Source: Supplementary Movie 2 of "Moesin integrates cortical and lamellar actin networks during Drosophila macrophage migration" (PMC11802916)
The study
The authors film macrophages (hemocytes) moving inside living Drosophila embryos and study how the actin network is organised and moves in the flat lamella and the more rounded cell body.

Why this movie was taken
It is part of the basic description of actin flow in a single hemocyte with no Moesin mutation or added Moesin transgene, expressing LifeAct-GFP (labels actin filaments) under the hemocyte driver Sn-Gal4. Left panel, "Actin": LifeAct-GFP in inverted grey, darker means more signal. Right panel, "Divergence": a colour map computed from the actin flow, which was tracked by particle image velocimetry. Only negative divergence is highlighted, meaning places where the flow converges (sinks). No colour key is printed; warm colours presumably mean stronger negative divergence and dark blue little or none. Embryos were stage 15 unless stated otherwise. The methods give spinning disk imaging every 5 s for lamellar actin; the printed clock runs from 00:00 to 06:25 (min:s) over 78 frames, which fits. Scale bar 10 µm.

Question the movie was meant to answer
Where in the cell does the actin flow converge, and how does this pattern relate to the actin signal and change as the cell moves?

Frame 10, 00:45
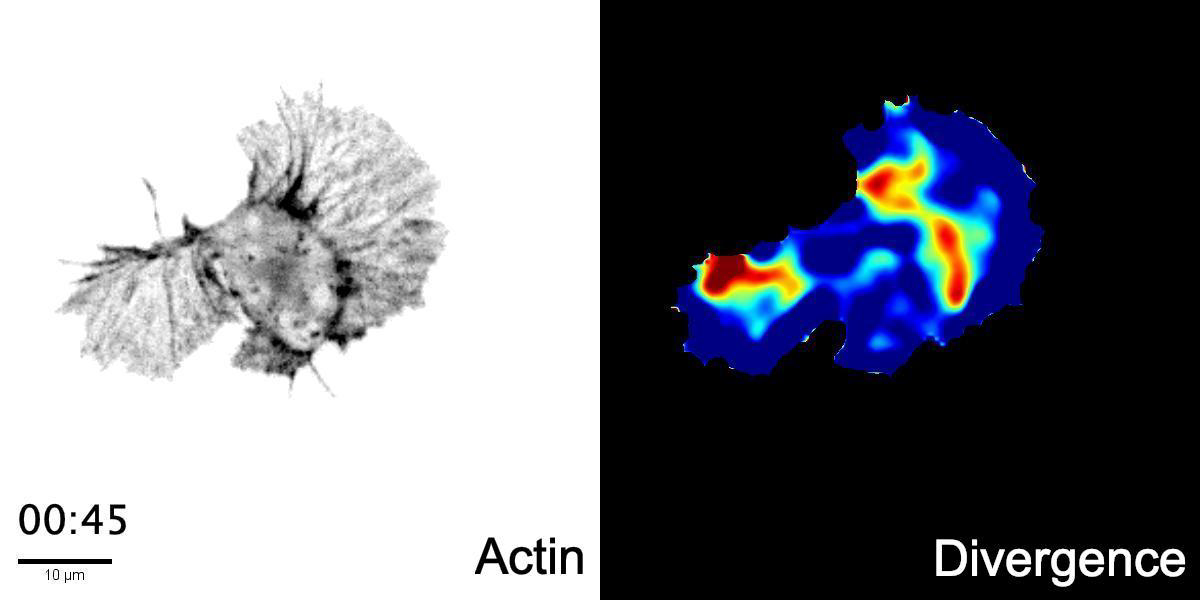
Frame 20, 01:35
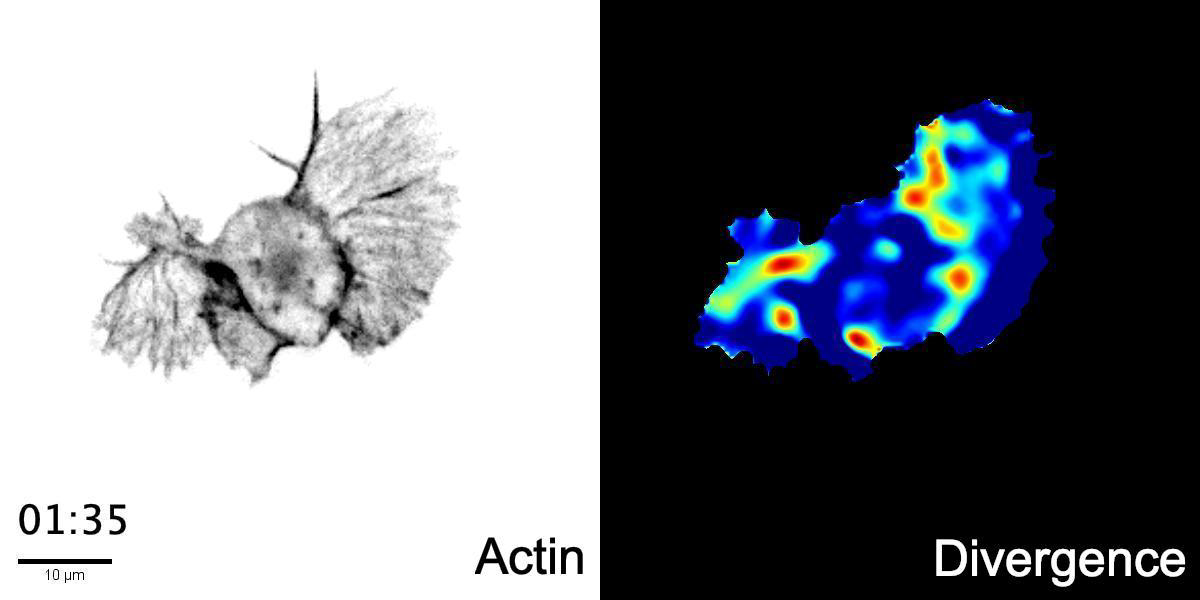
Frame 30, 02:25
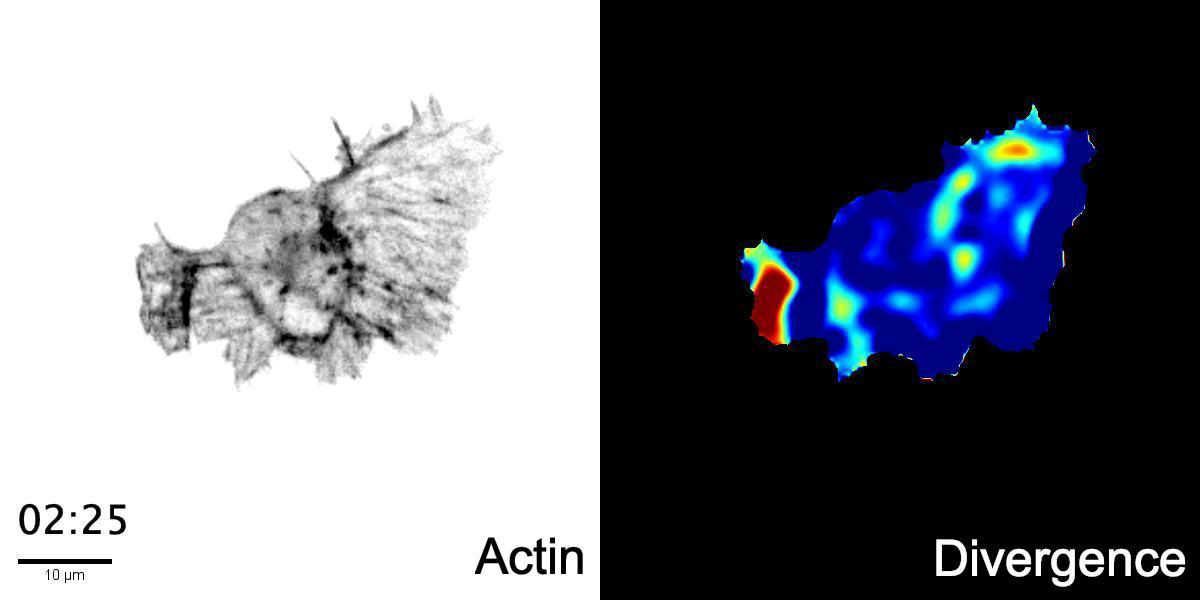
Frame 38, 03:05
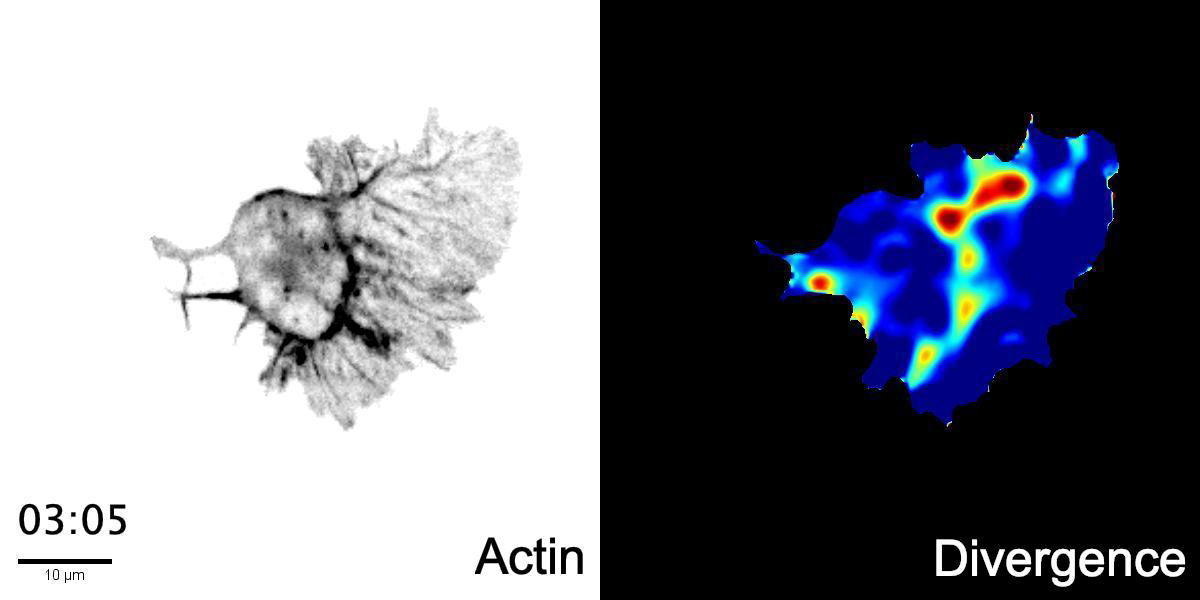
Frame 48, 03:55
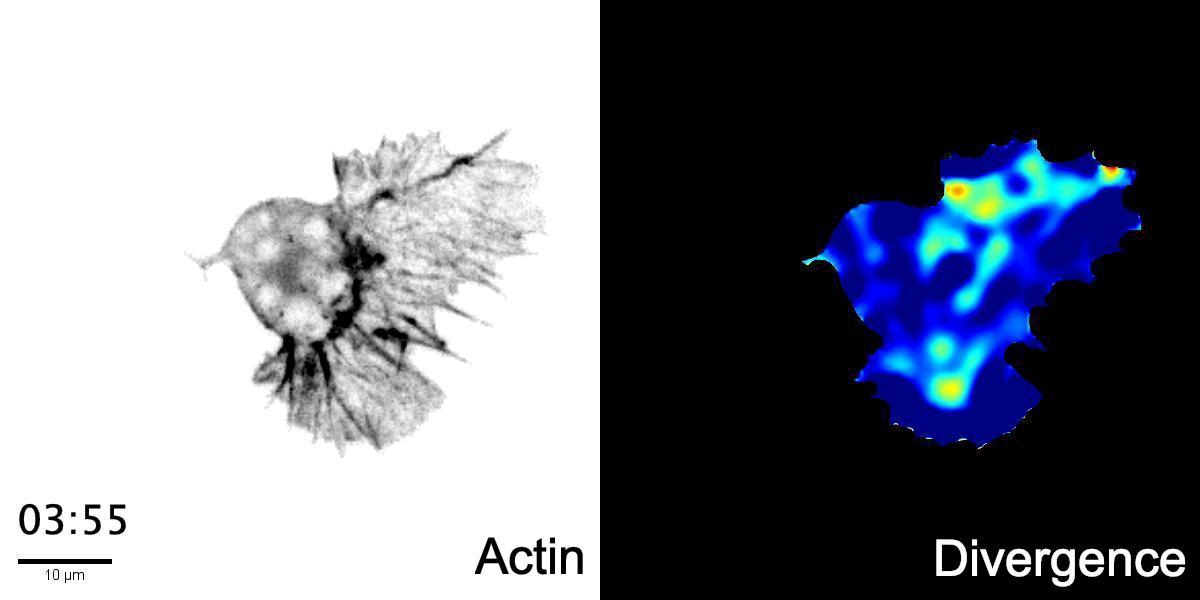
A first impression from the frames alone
Early side-bias of convergence may foreshadow the later front. Seen: from about 00:40 to 02:10 the strong sinks lie mainly on the upper flank of both the large lamella and the opposite lobe. Their lower margins stay mostly quiet and advance. The new front later grows from the quiet side (sprout at 02:10, dominant lobe by 04:35), and the body moves obliquely that way after 05:00. The two lobes lie on opposite sides of the body yet share the bias. Inference: a cell-wide asymmetry of contraction may set the turn minutes before the body moves, either by suppressing protrusion on one flank or by freeing actin for the other. Alternatively, an external cue or obstacle on one side could drive both. The notes describe each flank separately but not this shared, possibly predictive bias. One cell and one turn could be coincidence.

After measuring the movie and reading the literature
Actin converges where this cell's edge withdraws
In this one fly macrophage, actin convergence leans to one side for a while, but it mostly marks edge pulling back at that same moment; the cell body later moves the other way, which is one turn only, and the one other normal cell we could measure showed neither link.

The claim that early one-sided convergence sets a later turn needs many turns, a lead over edge change, and repeats. Only one turn exists, no lead over edge change was found, and the one comparable control cell did not show it. Myosin and neighbours could not be tested.

A migrating fly macrophage keeps a flat actin sheet flowing inward, and places where that flow converges are read as network compression. The printed map is sound: flow recomputed from the actin panel matches it (r=0.85, against 0.13 for mismatched frames). On the left lobe the upper-flank bias is real in 19 of 19 frames (0.44 against 0.15), but present from the start. On the right lamella it is clear only from about 01:30. The lower side was a strong sink while retracting in the first 40 s, and lamella below the body began regrowing at 00:45-01:00, before the clear two-lobe bias. The body drifts slightly up during the bias and moves down from about 04:10.

In this cell sinks coincide with local withdrawal. Sink density correlates with edge change in the same sector at -0.58, strongest at zero lag and beyond every rotated pairing. Of 18 coupled sectors (19 tested) the sink leads in 4, coincides in 7 and lags in 7. Convergence shows no delayed relation to extension on the opposite side.

Several results cut against me. Area-summed sinks peak before peak retraction in 8 of 8 upper-right sectors, though per area in only 2 of 8. The Movie 11 control shows no coupling (0.01), even though the main film degraded the same way still gives -0.40 to -0.47; its edge moves less and its overlays had to be filled in. So the description holds in 1 of 2 control cells. And the direction opposite to convergence matches body displacement 120 s later (cos 0.83), better than shape (0.07) or past motion (0.56). I read this as the body trailing a lamella already redistributed in a single slow turn; that is inference. The Movie 11 control had no such lead.

The paper plots convergence only as snapshots and cortex or lamella averages (Figs 1, 2), and never against turning. In the same cells, retraction before new protrusion is published for collisions; repelled Dictyostelium retract first, and a model turns cells by contraction asymmetry. What is left as new is the timing in one cell.

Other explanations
1. Cell-wide contraction asymmetry sets the turn (first reader). For: the direction opposite to convergence in frames 9-27 is -35°, later body path -55°; in this 1 turn it matches body displacement 120 s later with cos 0.83, better than shape polarity (0.07) or past centroid motion (0.56), and in circular-shift tests no shift did better at 90-120 s. Against: clear two-lobe bias only from frame 19, after growth below the body began; no lead over edge change; the opposite-convergence direction wanders (24, -32, -37, -12, -59, -121°), close to concurrent centroid motion; Movie 11 control shows no such lead (0 of 1). About 10%.
2. External cue, obstacle or neighbour on the upper side. The cell is masked, so neighbours cannot be seen; untestable here. About 10%.
3. Colour-map, PIV or drift artefact. Rejected for the sinks: independent flow r=0.85. Sample drift cannot be checked without a background; a rigid shift does not create divergence (established), but would alter body and edge tracks. About 2%.
4. Slow autocorrelation of a single lamella redistribution. Probably explains much of the 120 s body lead (inference): past motion alone reaches 0.56-0.66, and 78 frames hold one turn. It can coexist with the leading explanation.

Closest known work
PMC4398973 (opened, passages) is nearest: same cells; on collision, lamellar retraction precedes new protrusion away from the partner and is proposed to drive repolarization. Differs: collision-triggered; no collision is visible here.
PMC11802916 (source, opened): sinks as compression around the cell body; no flank bias or timing.
PMC5705165 (opened, passages): model in which contraction-driven flow retracts the boundary and a self-reinforcing side asymmetry turns the cell. Differs: theory for keratocytes, circular paths.
PMC5863766 (opened, passages): Dictyostelium in repellent: the rear retracts first, myosin precedes it by 2-4 s, the front protrudes about 30 s later. Differs: imposed cue, unpolarized start.
Left as new: only the per-sector zero-lag timing of sink and edge withdrawal, and the 120 s body lead, both from one cell. Yolland et al. (I recall it as the source's earlier flow paper; a lead only) was not found in the index and not read, so whether it covers this is unknown.

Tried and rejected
Automatic body tracking locked onto actin foci and the left lobe; body marked by hand instead. Area-summed sink seemed to predict retraction for minutes (r=-0.36 at +120 s); per area this vanished (-0.02). Right-lobe bias depended on the cut, so six definitions were compared. Convergence measured from the body rather than the mask centroid gave the opposite immediate sign: body moves towards it (cos +0.56 at lag 0, -0.37 at 120 s). Movie 11 control: whole-cell vector most negative for displacement starting 60 s BEFORE (cos -0.87, vs -0.46 at zero), and opposite-sector correlation -0.42 at zero lag, both unlike the main cell. Tests that could not be run: many turns, myosin imaging, local Rho activation, neighbours. Rows past 520 px were cropped in my analysis; the mask nears this from about frame 65, so late lower areas (and frames 66-78) are underestimates.

